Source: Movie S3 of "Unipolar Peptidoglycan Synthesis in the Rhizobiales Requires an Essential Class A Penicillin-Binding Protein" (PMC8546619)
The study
The authors ask which enzymes build the peptidoglycan cell wall in Agrobacterium tumefaciens, a rod-shaped plant pathogen that was already known to elongate from one pole and then divide at midcell. They use gene deletions and depletions, fluorescent cell wall probes, wall composition analysis and antibiotics that target the wall.

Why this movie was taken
A. tumefaciens has 14 LD-transpeptidases, wall cross-linking enzymes too numerous to delete easily, so drugs were used to probe them. Faropenem is a penem, a beta-lactam antibiotic. Wild-type cells grow on a 1% agarose pad of ATGN minimal medium containing 1.5 µg/ml faropenem. Single panel, differential interference contrast (DIC), greyscale; no fluorescent marker. One image every 10 min, 85 frames, about 14 h in all. No clock or scale bar is visible in the frames supplied, and the old and new poles are not marked.

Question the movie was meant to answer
Does faropenem change the growth, shape or division of the cells, and if so, when and where in the cell?

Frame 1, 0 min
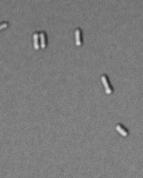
Agrobacterium tumefaciens keeps its rod shape with a thin peptidoglycan wall, a mesh of glycan strands cross-linked by short peptides that lies between the two membranes and holds in turgor. From other work, this species adds new wall mainly at the new pole, the end made by the last division, then shifts synthesis to midcell, where the division machinery builds the septum and two new poles. Penicillin-binding proteins make 4-3 cross-links using a catalytic serine; LD-transpeptidases make 3-3 links using a cysteine, and these are about 30% of the cross-links here against a few percent in E. coli (PMC11527210). Faropenem is reported to lower both kinds of link in this species (PMC11527210), so it tests what happens when cross-linking falters while growth continues. A defect at one pole, at midcell or all along the rod would point to different synthesis sites, though not by itself to one enzyme.

At the start the cells still have intact, turgid walls: five whole rods and one cut off by the field edge are straight, with no branches or ghosts. The longest already has one slightly broader pole, so that feature cannot yet be called a drug response. Lengths differ, the longest being about one and a half times the shortest, which is probably newborn, as expected of an unsynchronised population. Two rods lie side by side, possibly sisters, but none is clearly constricted.

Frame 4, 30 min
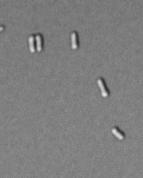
The cells are holding turgor, and some have probably begun to insert wall in the drug, with no visible failure after 30 min on faropenem. The shortest rod lengthens in small, even steps by about 6%, and the two side-by-side rods by roughly as much, while the isolated rod and the longest rod hardly change. These gains are near the measuring limit. All five whole rods stay straight and intact, with no division, bulge, branch or lysis; their shared displacement is field drift, not motility.

The wall probably keeps its shape because cross-links made before exposure still carry most of the load. A drug that blocks new cross-linking weakens the wall only as fresh material is added or old links are cut, so a small amount of growth need not show as damage. Adjustment to the pad could explain why two rods lag, and without an untreated control the two cannot be told apart. The longest rod's slightly broader, brighter pole has not grown, so it is not yet a drug response.

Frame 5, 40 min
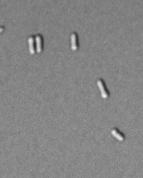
The cells still bear turgor on intact walls at 40 min, and the early lengtheners keep elongating slowly. In this single 10 min step every change is close to frame-to-frame variation, but the shortest rod is now roughly a tenth longer than at the start and the two side-by-side rods nearly as much, while the isolated rod has barely changed. None has divided, swollen, branched or lysed.

The shortest rod has a faintly uneven outline near its middle. This could be the start of a midcell constriction or a slight bend, and one frame at this resolution cannot decide. A true constriction should deepen at the same place, whereas a drug-weakened site would be expected to widen. The broader pole of the longest rod has not enlarged, so it still gives no evidence of local wall failure.

Growth without deformation suggests that the wall added so far is too little, or still linked well enough, to yield. It does not show that faropenem has yet to reach its targets, because enzymes could already be acylated without any visible change in shape.

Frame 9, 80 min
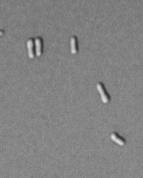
The cells are elongating slowly, so wall insertion continues under faropenem. Over these 40 min the longest rod, the shortest rod and the left member of the side-by-side pair each lengthen by about 7–9%, the right pair member by about 6%, and the isolated rod not measurably. Enough cross-linking evidently remains to hold turgor, since no cell lyses, branches or balloons. The isolated rod's lag could reflect cell-cycle stage, recovery on the pad or drug sensitivity.

The growth is already one-ended in two cells. One pole of the longest rod and one pole of the right pair member keep a constant distance from each other while the opposite pole of each moves outward, as unipolar growth predicts. The longest rod advances at its wider end and the right pair member at the end that points away from that fixed pole. The left pair member and the shortest rod also shift bodily, so their growing ends cannot be told.

The shortest rod's uneven outline persists without deepening, so it is not yet a constriction. The longest rod's wider end now blends further toward midcell, and the left pair member looks slightly wider in one half. Both could be early weakening of newly made wall, but the differences remain near the resolution limit.

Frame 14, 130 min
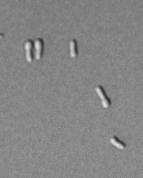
The walls are now yielding in a restricted zone near one pole. In the longest rod, the end that was already slightly broader develops a distinct shoulder, clearest from 120 min, while the rest of the rod stays narrow. Both members of the pair widen toward the same end and are pushed slightly apart there. The changes persist and build, so the earlier hints of weakening were probably real.

Turgor acts on the whole wall, so local swelling points to locally weak or misplaced material. The likely explanation is that faropenem impairs cross-linking where new wall is inserted, while older wall holds its width. In the longest rod and the right pair member the swelling end is also the end that advances, while the opposite pole stays put, which supports growth-zone damage, but the poles' ages are unknown. If the pair are sisters that folded together after division, their new poles would lie at the same end; this is a guess.

All three swelling cells lengthen by slightly over a tenth, so insertion has not stopped. The isolated and shortest rods gain only about 4%, and no cell divides or lyses.

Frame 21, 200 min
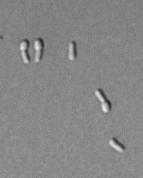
The weakened wall near one pole keeps yielding, turning the shoulders of the same three cells into rounded bulges joined to rods of nearly unchanged width. The swelling grows gradually rather than bursting. That suggests continued insertion of poorly cross-linked wall, or slow cleavage of links that are not replaced, with enough mesh left to hold turgor. Older wall, or at least wall that is not being remodelled, probably keeps the other half narrow.

The bulge is broadest a little behind the tip, most clearly in the longest rod, whose end still tapers. The very pole may therefore be less deformable, with the weak zone next to it. The narrowing at each bulge's base is the edge of the swelling, not evidence of a septum. The left pair member now bends there, and the pair separates further, probably pushed by the bulges.

The pair grows most: the right member lengthens by nearly a fifth, almost all by advance of its bulged pole, and the left by slightly over a tenth, against about 7% in the longest rod. The shortest and isolated rods each gain about 6%, and the shortest has a smooth outline, weakening the earlier constriction idea. Both remain unbulged although they are elongating. No cell divides or lyses.

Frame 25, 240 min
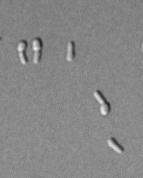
The same three cells keep swelling at the zone of weak wall, and they now differ in how they grow. The bulges are rounder and meet the narrow rods at a sharper step, so turgor is still stretching wall that is probably under-cross-linked without rupturing it. The right pair member changes most: it lengthens by nearly a tenth in 40 min, no slower than before, nearly all of it in the bulged half, while its narrow half hardly changes. Stretching of existing wall could contribute as well as insertion. The left member and the longest rod gain only 1–3% in length, so their remaining change is mostly in bulge shape and width.

The narrow halves keep their width, as expected if older cross-links persist there. The step at each bulge's base has not become a cleavage furrow.

The two unbulged rods stay intact and lengthen by about 6% each, faster than before, so wall is being made in them too. The one nearest the pair is slightly wider at the end opposite the pair's bulges, but its other pole is the one that moves, so where it grows is not clear. No cell divides or lyses.

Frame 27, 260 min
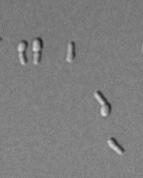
The bulged cells are still yielding at the same weak zones, and their turgor is held. The longest rod's swelling becomes slightly larger and rounder, with its length up by only about 1%. The right pair member still advances its bulged pole, lengthening by about 3%, while the left member keeps its length; the steps at their bases look marginally sharper. This continues to fit poorly cross-linked wall spreading at one end while older wall resists, but such small gains cannot separate insertion from stretching.

The two unbulged rods may now be starting the same response. The rod nearest the pair flares a little more at its already wider end. The rod beyond the longest cell's bulge lengthens fastest of all, by about 4% in 20 min, and has one broader end with a faint shoulder behind it, clearest at 260 min. If these persist and widen, these cells are probably delayed rather than resistant, perhaps because they reached the relevant stage of growth later. No cell divides or lyses.

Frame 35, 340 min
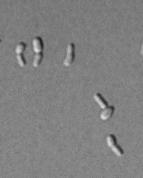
The same weakening has now appeared in the two late rods, so they were delayed rather than resistant. In the rod beyond the longest cell's bulge, the faint shoulder becomes a clear swelling by about 290–300 min. The cell lengthens by about a fifth, and its swollen pole advances while the narrow pole stays fixed relative to its neighbours. The rod nearest the pair gains slightly over a tenth, mostly at its flared end. Growth and weakness therefore lie in the same half of the cell, as expected if new wall is inserted there with too few cross-links.

The first cells now also extend the narrow side of the bulge's base. In the longest cell the neck moves about a fifth farther from the fixed narrow pole, at unchanged rod width, while the bulge broadens and turns obliquely across the rod's axis. The right pair member gains about a tenth in total, and its neck also moves away from its narrow pole. Wall may therefore be inserted near the junction, feeding both halves, with only one side giving way; a shifting neck could look similar. The left member bends more but gains no length.

The necks also tighten, to roughly two-thirds of the rod's width, which could include a division attempt, but no cell separates or lyses.

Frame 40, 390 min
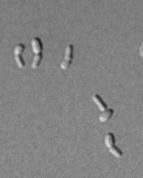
The delayed cells are now yielding fastest, while the three that swelled first have slowed or stopped in overall length. In the rod nearest the pair, the flared end rounds into a small bulge, set off by a notch that emerges at about 370 min and persists, and the cell lengthens by roughly a tenth. The rod beyond the longest cell gains as much. Its swollen pole advances while its narrow pole stays fixed, and the two halves meet at a sharper angle.

All five rods now share the same defect, a swelling to one side of a neck. Timing does not simply follow how much wall each had added: the last rods had grown by a third to a half before swelling, the longest by only about a fifth. The five did begin at broadly similar cell lengths, so a stage of the cell cycle may matter more; five cells are too few to be sure.

In the longest cell the narrow half keeps extending by about a tenth at normal width, so the wall next to the neck is probably still growing, while the bulge becomes more elongated across the rod axis. That could be uneven yielding or misplaced growth. The new notch could be the bulge's base or an attempted, off-centre septum; no cell separates or lyses.

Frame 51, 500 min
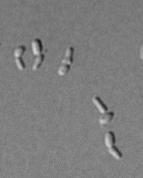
The delayed cells now enlarge on both sides of their necks, while in the longest cell the envelope of the bulge may be failing. The rod nearest the pair lengthens by about 20%. Roughly two-thirds of this lies beyond its notch, where the small bulge becomes a broad lobe; on the narrow side a collar swells and lengthens, so weak wall now flanks a ring that tightens to less than half the rod's width. That is what an attempted, off-centre division with poorly cross-linked septal wall might look like, but the halves stay joined. The rod beyond the longest cell gains about a tenth, shared between the swollen half and the narrow side of its bend, so insertion near the junction is likely there too.

The longest cell's neck also tightens to about half the rod's width. From about 460 min its bulge loses its smooth, rounded relief, and by 480–500 min faint material lies beside it. Local leakage or membrane blebbing is probable, though focus could contribute; the narrow half keeps its shape and contrast, so whole-cell lysis is not shown.

The pair barely lengthens. A speck beside the right member's junction persists from about 440 min and could be a shed vesicle or debris.

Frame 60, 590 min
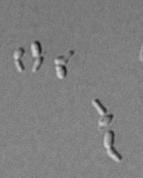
The narrow half of the rod nearest the pair is emptying. From about 520 min it progressively loses DIC relief, leaving by 560–580 min a faint strand with a small dark remnant at the far pole. The collar beside it does not fade but spreads sideways and gains relief, and the lobe across the notch swings round, widens and looks stronger; part of the lobe's gain could come from its new orientation, since DIC shades edges by direction. The cell as a whole therefore shows no net loss of material. Cytoplasm has probably been drawn or pushed out of the narrow half into the yielding collar, and perhaps the lobe, although some leakage is not excluded. The old wall has not ballooned.

The emptying stops at the collar, not at the notch: collar and lobe, on either side of the notch, both stay in relief. The event thus gives no direct evidence of a sealed septum there. In the longest cell the neck tightens further, and the narrow half stays sharp beside its persistently irregular, probably leaking bulge; there a seal is more plausible.

The rod beyond it gains slightly over a tenth, about equally in the swollen half and on the narrow side of the bend. The pair is essentially unchanged.

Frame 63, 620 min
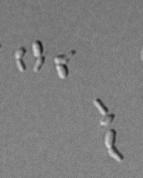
The emptied half of the rod nearest the pair has little left to lose. The strand between the collar and the dark remnant dims through this half hour and is faintest at 620 min, with a short stub by the collar. An empty sacculus would still join them, since thin wall without cytoplasm gives almost no DIC contrast, so this is not evidence of a physical break.

The collar and the lobe across the notch both stay in sharp relief, and the lobe becomes slightly broader, so both still appear to hold cytoplasm under turgor. The boundary between full and empty therefore lies where the collar meets the narrow half; whether the notch itself is sealed cannot be told.

The longest cell's bulge remains irregular and low in contrast, with its narrow half intact, so that damage has not spread. The rod beyond it lengthens by about 3–4%. Its swollen half keeps its length while the narrow side of the bend gains, so the swollen pole is carried forward, probably by wall added near the junction. The pair holds its shape without measurable growth.

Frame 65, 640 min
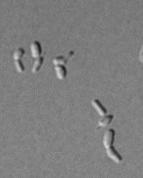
The emptied half of the rod nearest the pair has probably settled into an empty, still-attached sacculus. A faint strand is seen between the collar and the dark remnant at 630 and 640 min, stronger than at 620 min, and the remnant keeps its distance from the collar, so the strand's changing visibility is probably focus or contrast flicker. Collar and lobe keep their relief and size, so the cytoplasm that remains seems securely held on both sides of the notch.

The longest cell's bulge has a faint dark thread at its outer end at 630 and 640 min, perhaps a membrane bleb or leaked material. This fits continuing local envelope failure, while its narrow half stays intact.

The rod beyond it lengthens by roughly 3%, its swollen pole narrowing the gap to that bulge. The gain again lies at least partly on the narrow side of the bend, where the wall next to the junction widens slightly, like a weaker version of the collar in the rod nearest the pair. Weak wall may be going in on both sides of this junction too. The pair does not measurably change.

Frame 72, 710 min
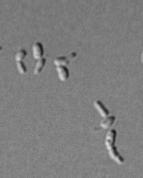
The last smoothly outlined rod, the one beyond the longest cell, abruptly loses its even interior. It lengthens by about 3% up to 660 min and then stops, with its swollen pole almost touching the neighbouring bulge. At 710 min the swollen half is slightly narrower and mottled, with a dark internal spot, and the narrow half is uneven too. The other cells keep their sharpness in that frame, so focus is an unlikely cause. Cytoplasm shrinking or clumping inside a persisting sacculus fits best, after a leak or an osmotic jolt; no breach is visible, and one frame cannot say whether it is final.

Both halves change within one 10 min step. That would be easiest if they still shared cytoplasm, though two separate compartments could react together.

In the rod nearest the pair, the lobe lengthens by about 5% from 690 min and the collar gains relief, so both parts still hold turgor and may be growing again beside the empty half. The thread beside the longest cell's bulge becomes distinct from about 660 min and extends outward, consistent with continued blebbing or leakage. The pair holds its shape.

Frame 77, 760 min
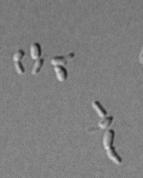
The rod beyond the longest cell has regained its shape instead of collapsing. Its mottling is still faint at 720 min and gone by 730 min. The swollen half then becomes smooth and slightly broader again, meeting the narrow half at a clearer step.

A brief leak or osmotic shrinkage could have pulled the cytoplasm from the wall, with the membrane then resealing and the cell refilling. Alternatively, the contents may have diluted and evened out inside a dead sacculus: the swollen half now looks flatter in relief than the narrow half. Without a viability marker these cannot be separated, and length does not change over this interval.

The rod nearest the pair is enlarging again. Its lobe lengthens by about another 5% and its collar spreads further sideways, on both sides of a notch that still holds them together, while the narrow half stays empty. Cells this deformed can evidently still expand, by adding wall or stretching it.

The thread beside the longest cell's bulge lengthens outward beyond the field drift, so membrane or cytoplasmic material is probably still escaping there. The pair is static.

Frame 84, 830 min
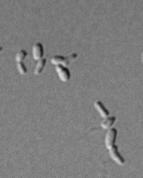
The collar and lobe of the rod nearest the pair are still under turgor and still yielding. The lobe lengthens by roughly a tenth and tilts slightly, the collar spreads farther sideways, and from about 800 min an indentation sharpens between them, clearest at 820–830 min. Both parts probably keep stretching or inserting poorly cross-linked wall while the junction holds. The indentation could be a stalled septum, but the daughters have not separated and the emptied half stays attached.

The rod beyond the longest cell lengthens by about 5%, its narrow pole fixed and its swollen pole closing on that cell's bulge; the gain appears mostly on the narrow side of the bend. Small as it is, this favours resealing and recovery over a dead sacculus. The thread by the bulge curves but reaches no farther, so leakage or blebbing there may have ended.

The pair is static. After nearly 14 h, no cell has completed a visible division. The narrow halves have never ballooned, but one has emptied and others have lengthened next to their necks. Faropenem damage therefore centres on the swollen half and the junction beside it, probably where new wall was inserted, although pole age and enzyme target remain untested here.

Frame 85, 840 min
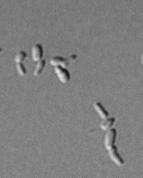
The damaged cells did not visibly change over this last 10 min: all five move together with the field drift, and none grows, divides or lyses clearly beyond frame-to-frame variation. In the rod nearest the pair, the lobe and collar keep their strong relief and the indentation between them persists, so both probably still hold turgor across a junction that has not separated. The rod beyond the longest cell also keeps its smooth outline, which is compatible with resealing but does not prove viability.

The thread beside the longest cell's bulge looks fainter and shorter. It may have left focus or thinned.

The movie therefore ends with wall damage concentrated in one half of each cell and around the neck beside it, and with division unfinished. Impaired cross-linking where new wall is inserted remains the likeliest cause, but DIC alone cannot identify the enzymes faropenem blocked.

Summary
*Agrobacterium* holds in turgor with cross-linked peptidoglycan and, from other work, adds wall at the new pole and then at midcell. In faropenem, most of the five whole rods elongated slowly from the first half hour and kept their shape for over an hour, probably because older cross-links carried the load. By 130 min three cells widened near one pole, and by 200 min these zones were rounded bulges on rods of nearly unchanged width. The other two followed at about 290–370 min, so they were delayed, not resistant. Growth was at first at the swelling end where it could be located. Later the narrow side of the neck lengthened too, at near-normal width or as a collar, in every cell but the left pair member.

Necks tightened without visible separation. The longest cell's bulge became irregular from 460 min. The narrow half of the rod nearest the pair emptied from 520 min, while its collar and lobe stayed in relief and later enlarged. The rod beyond the longest cell became mottled at 710 min, recovered its shape by 730 min and lengthened slightly. No division was visibly completed by 840 min.

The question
The movie answers it partly. Shape change is clear: swelling begins by 130 min and lies to one side of a neck in all five cells by 390 min. Division fails: none is completed in 14 h, whereas the cell in the paper's Movie S2, in a microfluidic device early in PBP1a depletion, divides about every 130–140 min. That is a rough comparison, not an untreated control. Growth continues for hours, at the swollen end and then around the neck (340, 500 and 620 min), so damage at the growing pole and at the later division site are both likely; pole age is unmarked and septa are not resolved. Elsewhere faropenem lowers both 3-3 and 4-3 cross-links in this species (PMC11527210), and DIC cannot tell which loss causes the swelling.

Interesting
In the rod nearest the pair, the narrow half empties while the collar and lobe gain relief (500–590 min). Cytoplasm may have moved into the yielding wall rather than leaked. Moderately sure; follow a cytoplasmic fluorescent protein with a membrane dye, and bleach one compartment to test whether the notch is sealed.

In the longest cell and the rod beyond it, the neck moves away from a fixed narrow pole (about 260–430 and 390–670 min). Wall may be inserted on both sides of a stalled division site, or the neck itself may shift. Moderate confidence; pulse-label with fluorescent D-amino acids and follow FtsZ.

Swelling starts at very different times, and after gains of about a fifth to a half, yet at broadly similar cell lengths. Onset may follow a cell-cycle stage more than the amount of wall added in drug. Low confidence with five cells; track many from birth and compare onset with length and FtsZ position.

